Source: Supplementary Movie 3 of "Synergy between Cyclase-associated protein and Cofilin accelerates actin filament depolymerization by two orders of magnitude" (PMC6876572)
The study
The authors use TIRF microscopy of purified proteins, without cells, to test what yeast Srv2 and Cofilin (Cof1) do at the pointed ends of single actin filaments.

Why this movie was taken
It shows how the pointed end was tracked and the Srv2 signal there measured. One rabbit muscle actin filament (10% Alexa-488 labelled, sparsely biotinylated to anchor it to the coverslip) is in 1 µM unlabelled Cof1 and 83 nM Cy5-Srv2ΔCARP, a labelled Srv2 construct; not every Srv2 hexamer carries a dye. Left: Alexa-488 actin in false colour (blue low, yellow high). Centre: the thresholded binary image (yellow) with a red line along the filament. Magenta circle and cross: the pointed end as detected from the binary image. Right: Cy5-Srv2ΔCARP channel, with a magenta square centred on that detected position. Printed clock 0 to about 129 s; about 0.65 s between movie frames. Yellow scale bar 1 µm.

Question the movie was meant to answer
What happens to the filament over time, and is there Cy5-Srv2ΔCARP signal at its pointed end, and when?

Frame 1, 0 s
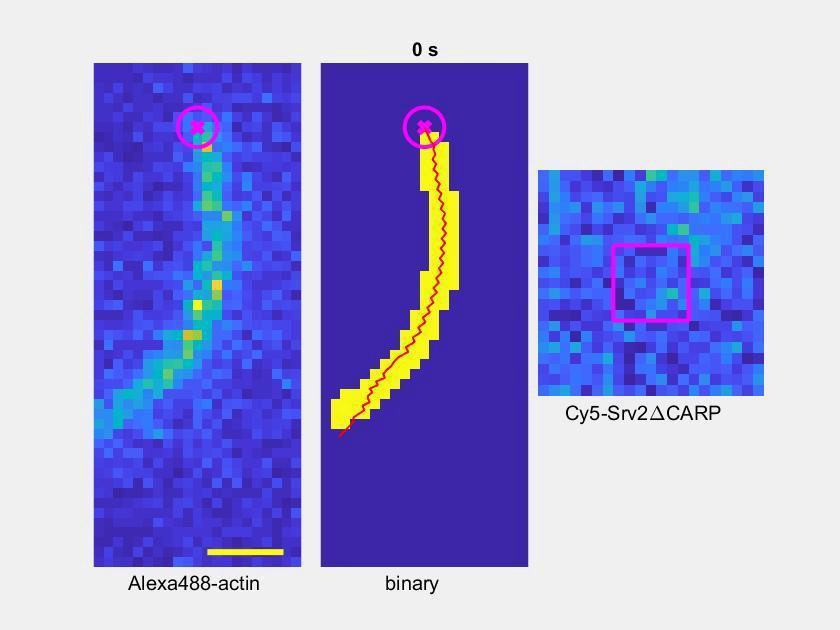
A single actin filament, free of any cell, is held on glass by sparse biotin links so that loss of subunits from its pointed end can be followed. Actin filaments are polar. The pointed end normally sheds ADP-actin only slowly, at a few tenths of a subunit per second in other work, which makes it a bottleneck for recycling actin. Cofilin binds the filament sides, twists the helix and promotes severing. Srv2/CAP forms hexamers whose helical-folded domains bind cofilin-actin, while the missing CARP domain normally helps monomers exchange nucleotide. This construct therefore lets the experiment ask whether Srv2 works at the end itself alongside Cof1.

At the start the filament is continuous, with about 4.5 µm traced from the pointed end, or some 1,600 subunits at about 370 per µm. Actin signal runs to the edge of the crop, so the barbed end is probably out of view. The uneven brightness fits sparse random labelling plus noise. Unlabelled Cof1 cannot be seen, so its coverage is unknown.

No distinct Cy5-Srv2ΔCARP spot stands out at the pointed end, only patchy background. The end may be unoccupied, or hold an undyed hexamer. One frame cannot show whether it is already shortening.

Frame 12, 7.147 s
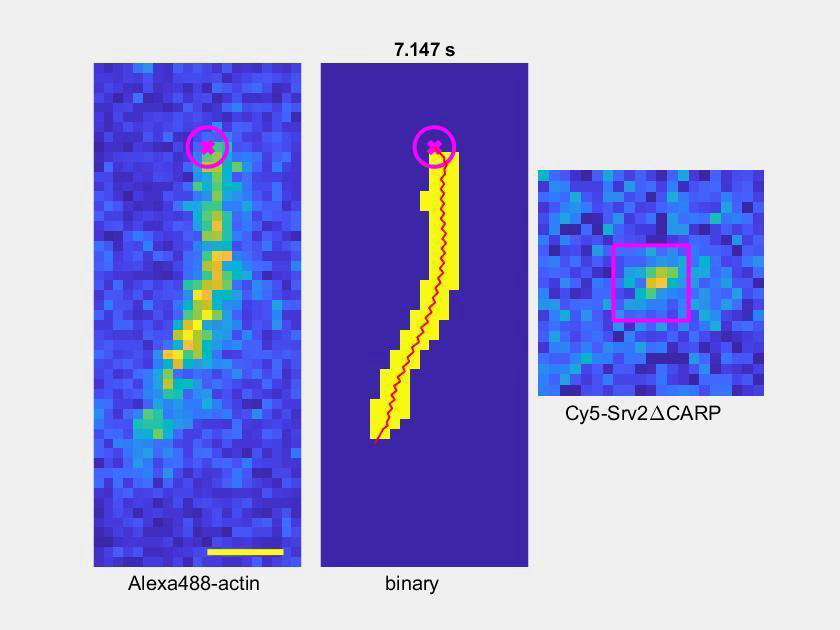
Srv2ΔCARP is now at the pointed end: a compact Cy5 spot sits at the detected tip. It is not a lasting occupancy. A similar spot near the tip at 1.3 s had gone by 2.6 s, a diffuse signal around 3.9 s is ambiguous, and the tip looked empty at 4.5 and 5.8 s. Labelled hexamers probably bind and leave within a second or two, though dye blinking could add gaps, and undyed hexamers could act unseen.

The pointed end has drawn back about 0.25 µm, or roughly 95 subunits. With tip jitter of about 0.1 µm between frames, shortening is suggested, not yet established. If real, about 13 subunits per second far exceeds spontaneous pointed-end loss.

The opposite arm swings on its sparse anchors, probably thermally. Its end now falls inside the crop, so my earlier guess that the barbed end was out of view looks wrong, unless that arm lifts out of the TIRF field. The dim end's fluctuating trace makes total length unreliable.

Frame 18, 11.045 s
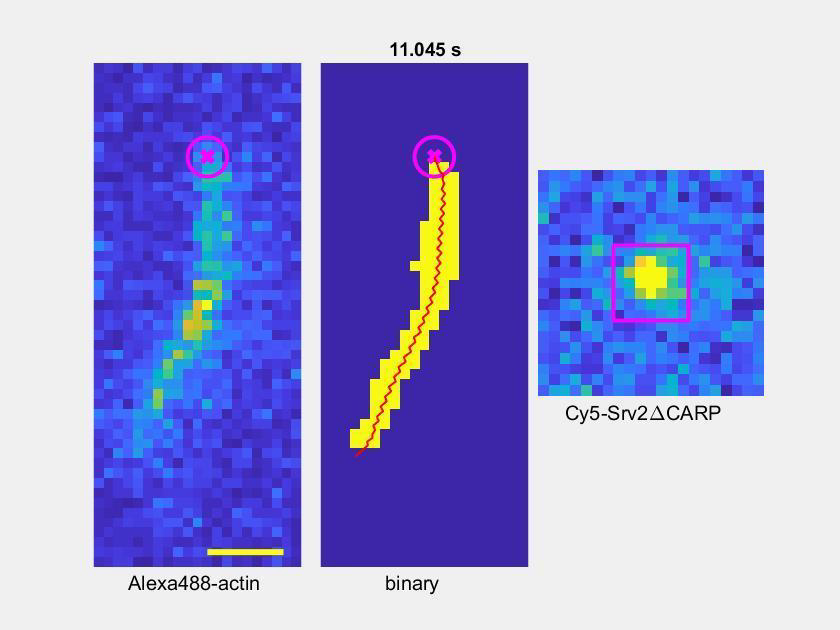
Srv2ΔCARP leaves the pointed end and then returns for a longer stay. The 7.1 s spot is gone by 7.8 s and the tip stays dark through 9.1 s. A much brighter Cy5 spot then appears by 9.7 s and persists to 11.0 s, at least 1.3 s and still bound. The higher signal probably means a hexamer carrying more dyes, or more than one hexamer, so brightness alone is not a count of molecules.

The detected tip has retreated only about 0.1 µm since 7.1 s, no more than its jitter. Over the whole 11 s the retreat is about 0.35 µm, or some 130 subunits at roughly 12 per second, which strengthens the case for shortening. The tip did not withdraw visibly faster once the bright spot arrived, so binding and subunit loss cannot yet be linked event by event; undyed hexamers could act during dark gaps.

The filament remains continuous, with no sign of Cof1 severing. The far arm keeps swinging.

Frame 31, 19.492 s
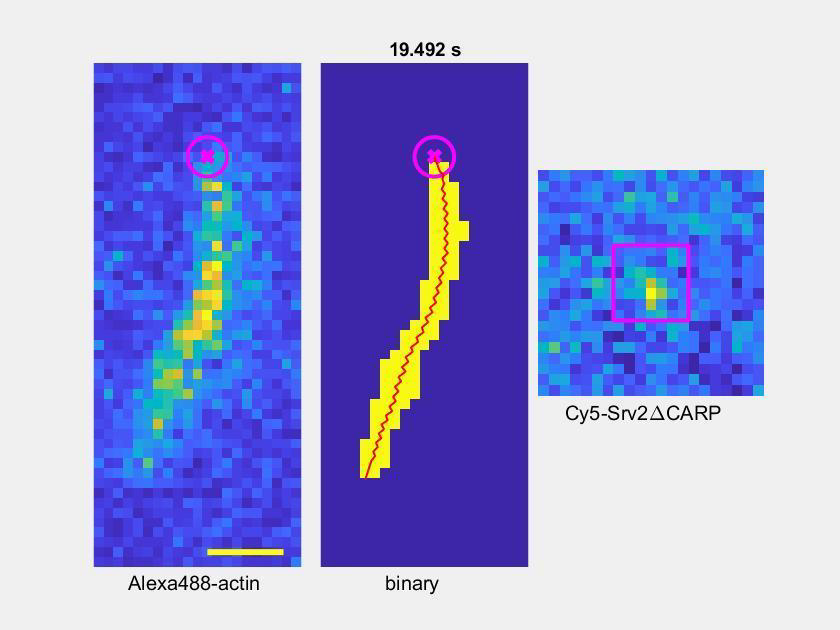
Srv2ΔCARP makes a second long visit to the pointed end, and the end goes on losing subunits slowly. The bright Cy5 spot seen at 11.0 s is gone by 11.7 s, so that stay lasted about 2 s at most. A new spot appears at 13.0 s, brightens to 13.6 and 14.3 s, when it is nearly as bright as the first, and has almost faded by 14.9 s. This is another stay of at least 1.3 s, either a new hexamer or the same one after a dye blink. The tip then looks empty from 15.6 to 16.9 s, and the weak signals at 17.5 and 18.2 s are ambiguous. At 19.5 s a small spot lies about 0.1 µm inside the detected tip, close enough to be at the end itself.

The detected tip happens to sit at the same place at 11.0 and 19.5 s, but those two positions are the inward and outward extremes of its jitter. Taken over neighbouring moments, the end draws in by about 0.15-0.2 µm, some 55-75 subunits at 7-9 per second, and the average since the start is close to 9. No single visit is followed by an obvious retreat, and Cof1 has not visibly severed the filament.

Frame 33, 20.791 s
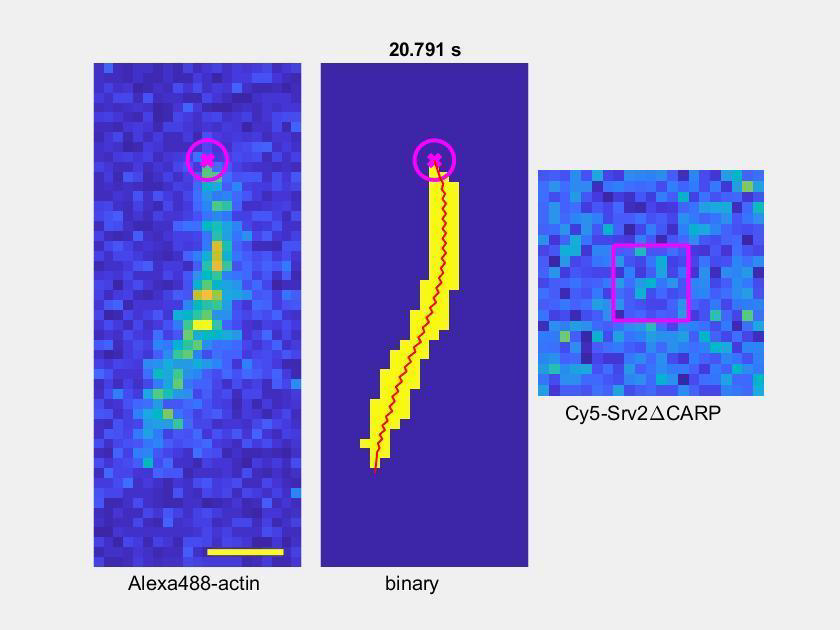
Srv2ΔCARP has left the pointed end again, after another brief visit. The compact Cy5 spot present at 19.5 s is gone by 20.1 s, leaving only weak, spread-out signal near background, and no distinct spot is there at 20.8 s. That fits labelled hexamers letting go within a second or two, although blinking or bleaching of the dye would look the same and an undyed hexamer could still be bound.

The pointed end shows no clear loss of subunits as the spot disappears. Its detected position draws in by about 0.13 µm at 20.1 s, but more than half of that is regained by 20.8 s. Regrowth of some 30 subunits in 0.65 s at a pointed end is implausible here, so thermal motion and noise in the dim tip are more likely. The net 0.05 µm, about 20 subunits, is within jitter. The filament remains continuous, with no sign of Cof1 severing.

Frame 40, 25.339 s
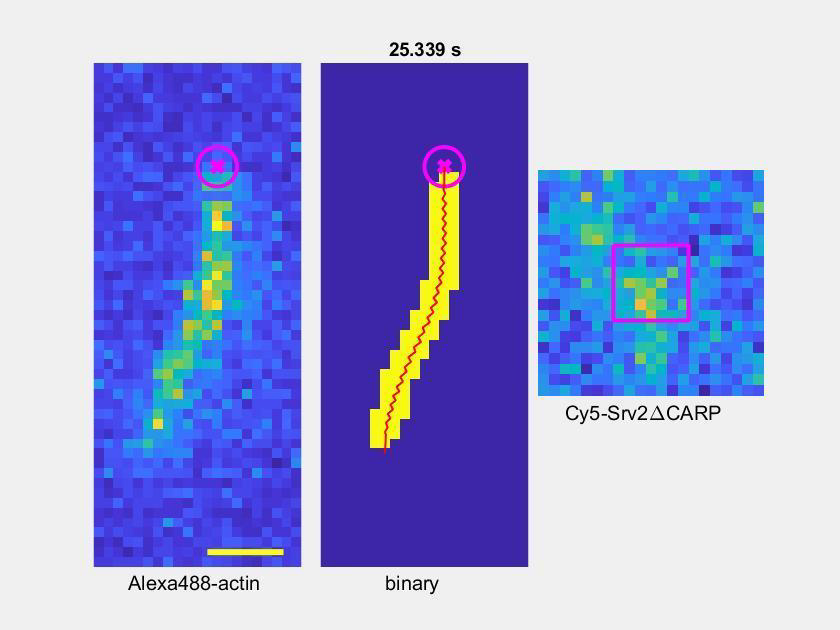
Srv2ΔCARP binds the pointed end again, in one of its clearest visits so far. The tip is dark at 21.4 s and carries only a weak central signal at 22.1 s. A compact Cy5 spot is there by 23.4 s, peaks at 24.0 s and is still bright at 24.7 s, giving a stay of at least 1.3 s, like the one near 10 s. By 25.3 s it is weaker, spread out and about 0.2 µm inside the detected tip. The hexamer may be leaving, the dye may be dimming, or the dim end may be poorly located, so I would not read this as sliding along the filament.

The pointed end sits about 0.09 µm further back, roughly 30 subunits, but this shift appears by 21.4 s, before the bright spot, and then barely changes. Being within jitter, it cannot be credited to this visible hexamer. The net loss since the start, near 0.5 µm, still averages about 7 subunits per second. The filament remains unsevered.

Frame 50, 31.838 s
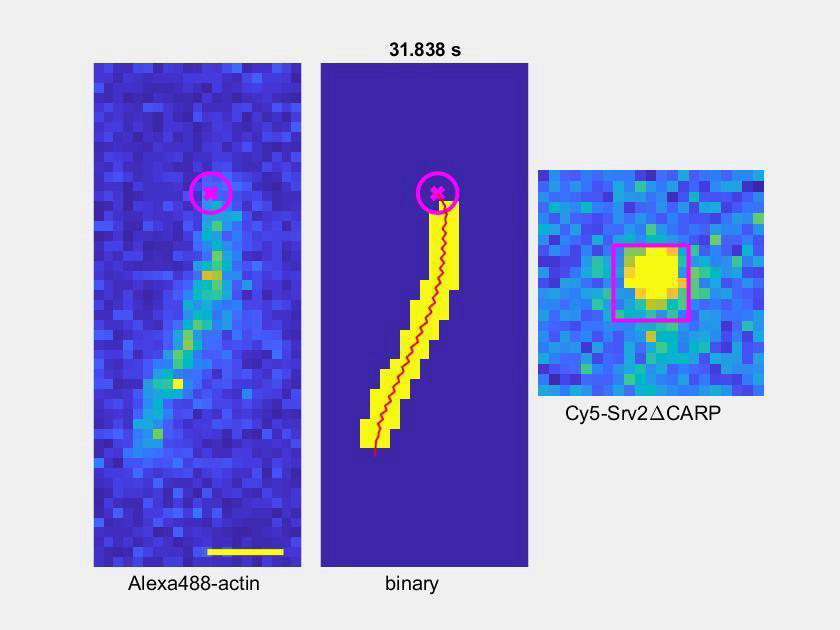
The pointed end is now clearly losing subunits. It holds still until about 27.3 s, then draws back step after step, by about 0.36 µm at 31.8 s. That is some 130 subunits at nearly 30 per second, well beyond jitter. The bend in the filament stays put while the tip approaches it, so the filament is shortening rather than sliding. The average since the start rises to about 10 per second, and the step stands out from the slower loss before it.

Srv2ΔCARP visits as this retreat begins. A compact Cy5 spot at the tip at 26.6 s is nearly gone by 27.3 s, and modest spots sit on the tip at 27.9 and 28.6 s. The tip is dark at 29.2 s, the signal at 29.9 s is off-centre, and the tip is dark again at 30.5 and 31.2 s while the retreat continues. By 31.8 s the brightest spot so far sits on it, probably several dyes, several hexamers or a small aggregate.

Most of the retreat precedes this bright spot, so it cannot be its cause. The weaker visits at 27.9-28.6 s coincide with the start of the retreat, which fits Srv2 acting with Cof1, but one overlap does not show cause. Undyed hexamers or Cof1 alone could also explain it. The smooth retreat, with no detached piece, argues against severing.

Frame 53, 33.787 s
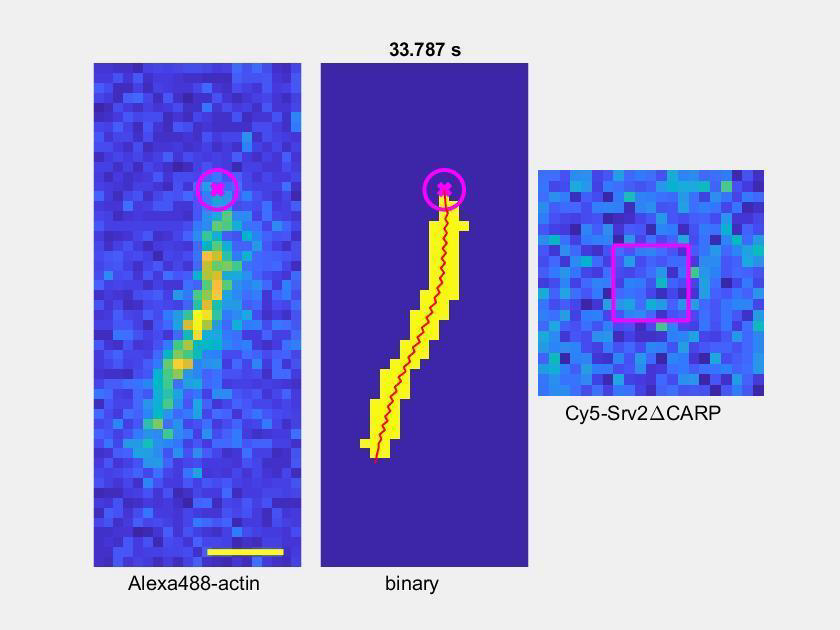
Srv2ΔCARP occupies the pointed end brightly, then leaves abruptly. The intense Cy5 spot stays at the tip through 33.1 s, at least 1.3 s, and is down to background by 33.8 s. Several dyes bleaching independently would usually fade in steps, so losing them all within about 0.65 s suggests that one multiply labelled hexamer, or a small cluster, let go as a unit. A saturated display could hide smaller steps, and a shared dark state is not excluded.

The pointed end barely moves during this stay or at the departure. Its detected position ends about 0.05 µm further out, within jitter rather than regrowth. Continued loss at nearly 30 subunits per second should have removed about 0.15 µm, so the burst has probably paused, bringing the average since the start back to roughly 9 per second. A bright hexamer is therefore not sufficient for visibly fast loss, although removal of a few subunits would go undetected. The filament remains continuous, with no visible severing.

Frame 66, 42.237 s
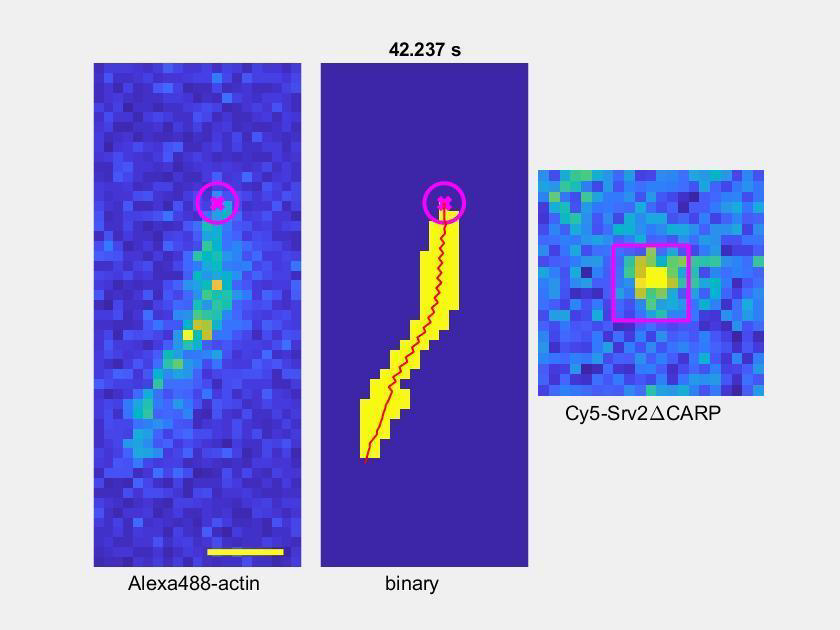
Srv2ΔCARP keeps cycling on and off the pointed end while the filament loses another small stretch of subunits. A compact Cy5 spot sits at the tip at 35.1 s and is gone by 36.4 s. Spread-out signal then lies around the tip at 37.0 and 37.7 s, small spots sit near it at 39.6 and 40.3 s, and it is dark at 40.9 s. By 42.2 s a bright spot is bound again, probably a multiply labelled hexamer or a cluster.

The pointed end holds still until about 36.4 s, then draws back, ending about 0.18 µm further in, some 65 subunits. This modestly exceeds jitter and keeps the average since the start near 9 per second. The retreat is largely complete before the bright spot arrives, so that binding did not cause it. It does overlap the weaker visits between 37.0 and 40.3 s, so visible Srv2 is not excluded as a contributor.

The spots at 39.6 and 40.3 s lie roughly 0.2 µm beyond the detected tip, so the dim end may then have extended further than the threshold recognised. The filament remains continuous, without visible Cof1 severing.

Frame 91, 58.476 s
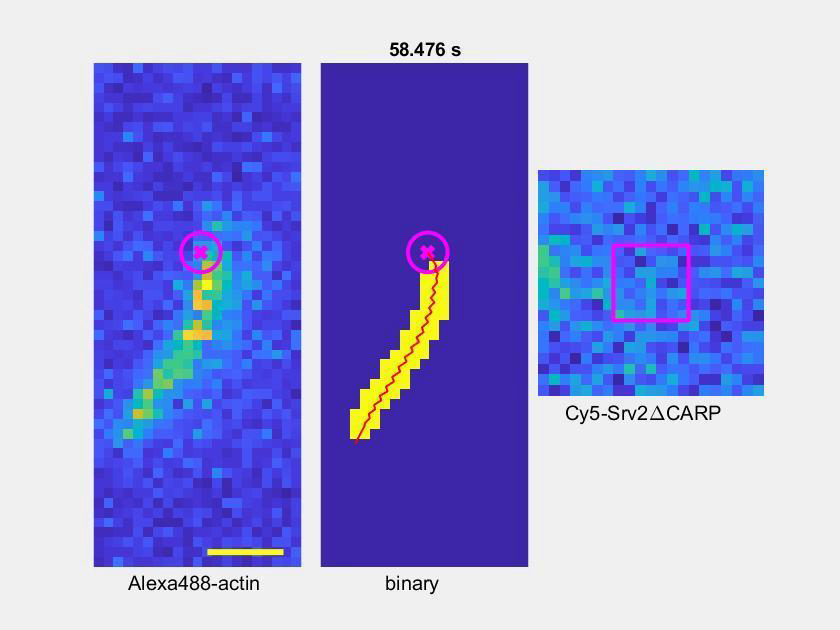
Srv2ΔCARP is found at the pointed end more often than at any earlier time, as a run of separate visits, yet the end barely shortens during most of them. The bright Cy5 spot of 42.2-42.9 s fades at 43.5 s and the tip is dark at 44.2 s. A bright spot is back at 44.8 s. At 45.5 s an equally bright spot lies about 0.8 µm to the side, off the end, and the tip itself is dark at 46.8 s. Modest spots follow from 47.4 to 49.4 s, the tip is dark at 50.0 and 51.3 s, with a spot between them, and weak signal returns from 52.0 s. The brightest visits of this later run come at 53.9 and 55.9 s. At 56.5 s the tip still carries signal, with a second spot about 0.6 µm beyond it, and by 57.2 s the tip is dark, as it is at 58.5 s. Quick exchange of hexamers explains this better than one long stay, although dye blinking could add gaps.

The pointed end holds within jitter until about 54 s and is about 0.15 µm further in by 55.9 s. Its detected position then jumps back by nearly 0.5 µm by 58.5 s. Dim actin still extends roughly 0.3 µm past the detected tip, however, so most of the last jump is probably the threshold missing the faint end. The real loss is smaller and the average stays near 8-10 per second. Frequent visible binding with little retreat again separates the two. No separated fragment indicates severing by Cof1.

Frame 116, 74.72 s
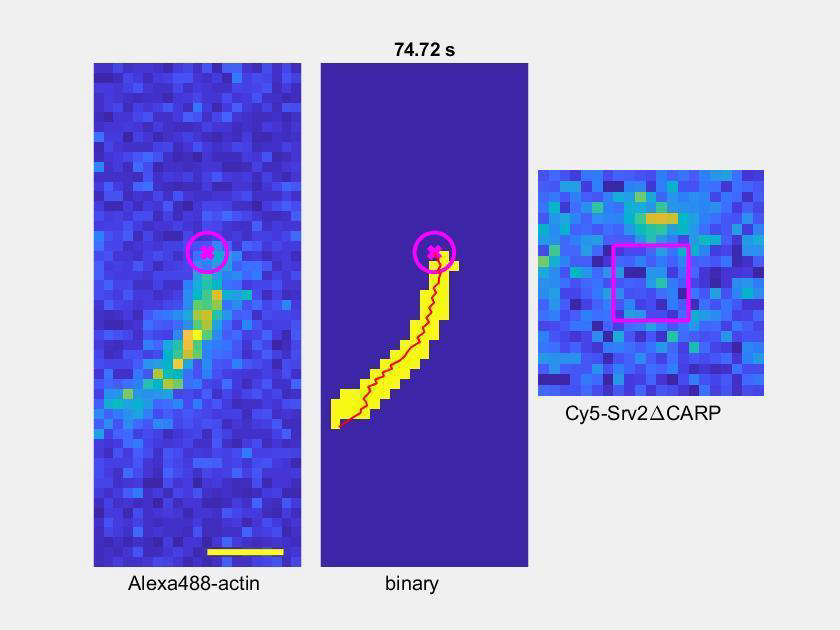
Srv2ΔCARP makes some of its brightest visits of the later movie to the region of the pointed end, which goes on losing subunits slowly. A bright Cy5 spot lies about 0.4 µm beyond the detected tip at 60.4 s, when the tip is momentarily placed too far in, so the dim end may have been occupied. Weaker spots sit at the tip at 62.4 and 63.0 s. A bright spot is on the tip at 64.3 s and remains at or just beyond it through 65.6 s, at least 1.3 s, before going dark by 66.3 s. Modest signal returns from 69.5 to 71.5 s, and the tip is then empty to 74.7 s.

Other bright spots cannot count as end binding. At 61.7, 70.2 and 74.7 s a spot lies about 0.9 µm beyond the tip, where no actin is visible. It is at nearly the same place on the glass each time although the tip moves, so labelled Srv2 is probably sticking to a surface site there.

By 61.1 s the detected tip is about 0.2 µm further out than at 58.5 s, which confirms that part of the earlier jump was threshold error. Real loss from 55.9 to 61.1 s was nearer 0.3 µm, about 100 subunits. The tip then draws in by about 0.2 µm at 74.7 s, some 80 subunits at roughly 6 per second, without a step at the bright visit. The average since the start stays near 8. No detached piece indicates Cof1 severing.

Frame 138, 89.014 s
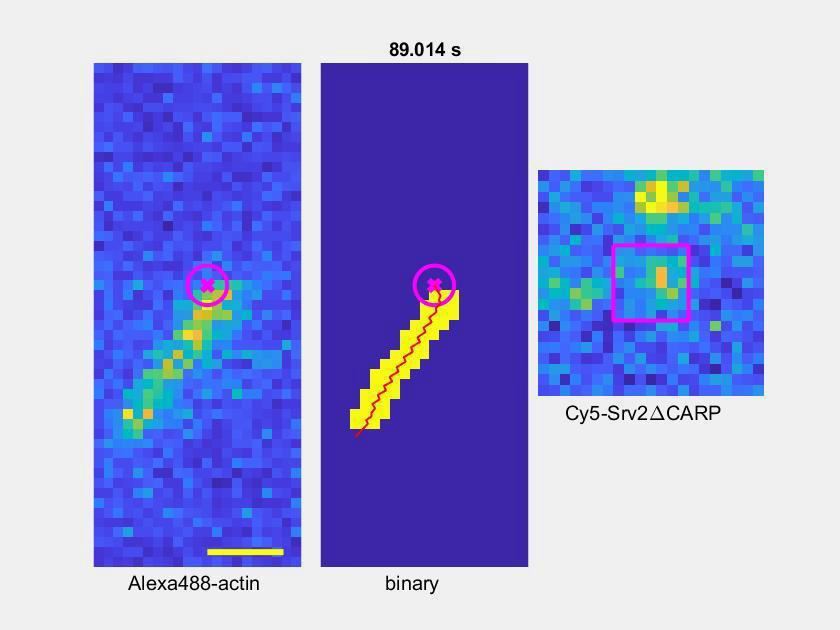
The pointed end has lost another clear stretch of subunits, while labelled Srv2ΔCARP visits it only briefly. The detected tip draws back by about 0.2 µm by 77.3 s, creeps a little further to 86.4 s, and ends about 0.43 µm in. That is some 160 subunits at roughly 11 per second, keeping the average since the start at 8–9. The far arm swings and the filament straightens, so thermal motion may add to individual steps, but the net shift exceeds jitter. No detached piece indicates Cof1 severing.

A compact Cy5 spot sits at the tip at 76.0 s and fades through 76.7 and 77.3 s. The tip is then dark in nearly every sampled moment, apart from a modest spot at 83.2 s, until another is present at 88.4 and 89.0 s. These are probably short visits, fewer than in the preceding half minute although loss has not slowed. Undyed hexamers with Cof1 could sustain the loss, as could visits too short to be sampled.

Bright signals at 76.0, 80.6, 81.9, 84.5, 85.1, 85.8 and 89.0 s lie about 0.9–1.4 µm beyond the tip, without visible actin. They do not share one spot: they scatter over roughly half a micrometre of glass, mostly along the strip where the filament used to lie. Repeated surface sticking there, with blinking or rebinding, is the likeliest reading.

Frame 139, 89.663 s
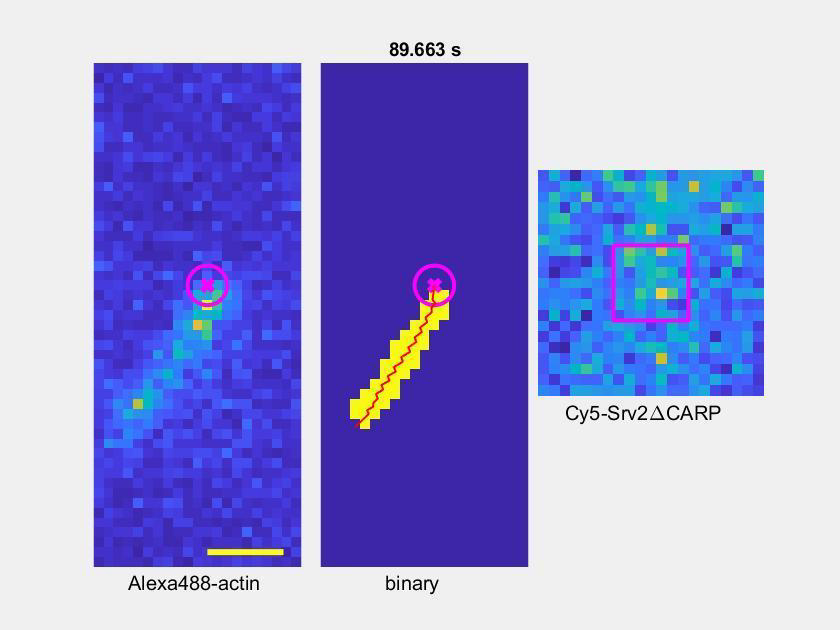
The pointed end holds its position over this single 0.65 s step, which is too short to reveal the slow loss seen so far. At 8-9 subunits per second, only about five or six should leave, roughly 15 nm, far less than one image pixel. No movement therefore does not mean that depolymerisation has stopped.

Labelled Srv2ΔCARP is leaving the tip, or its dye has dimmed. The modest spot present at 89.0 s is replaced by weak, scattered bright pixels, and similar ones lie well away from the actin, so they do not establish continued binding. A visit ending after about a second fits this, though a blinking dye would look the same.

The bright off-filament signal also vanishes, consistent with release from the glass or dye blinking. The filament looks dimmer and its far end is traced slightly shorter, but it stays continuous, and display scaling or noise could explain both; neither shows Cof1 severing.

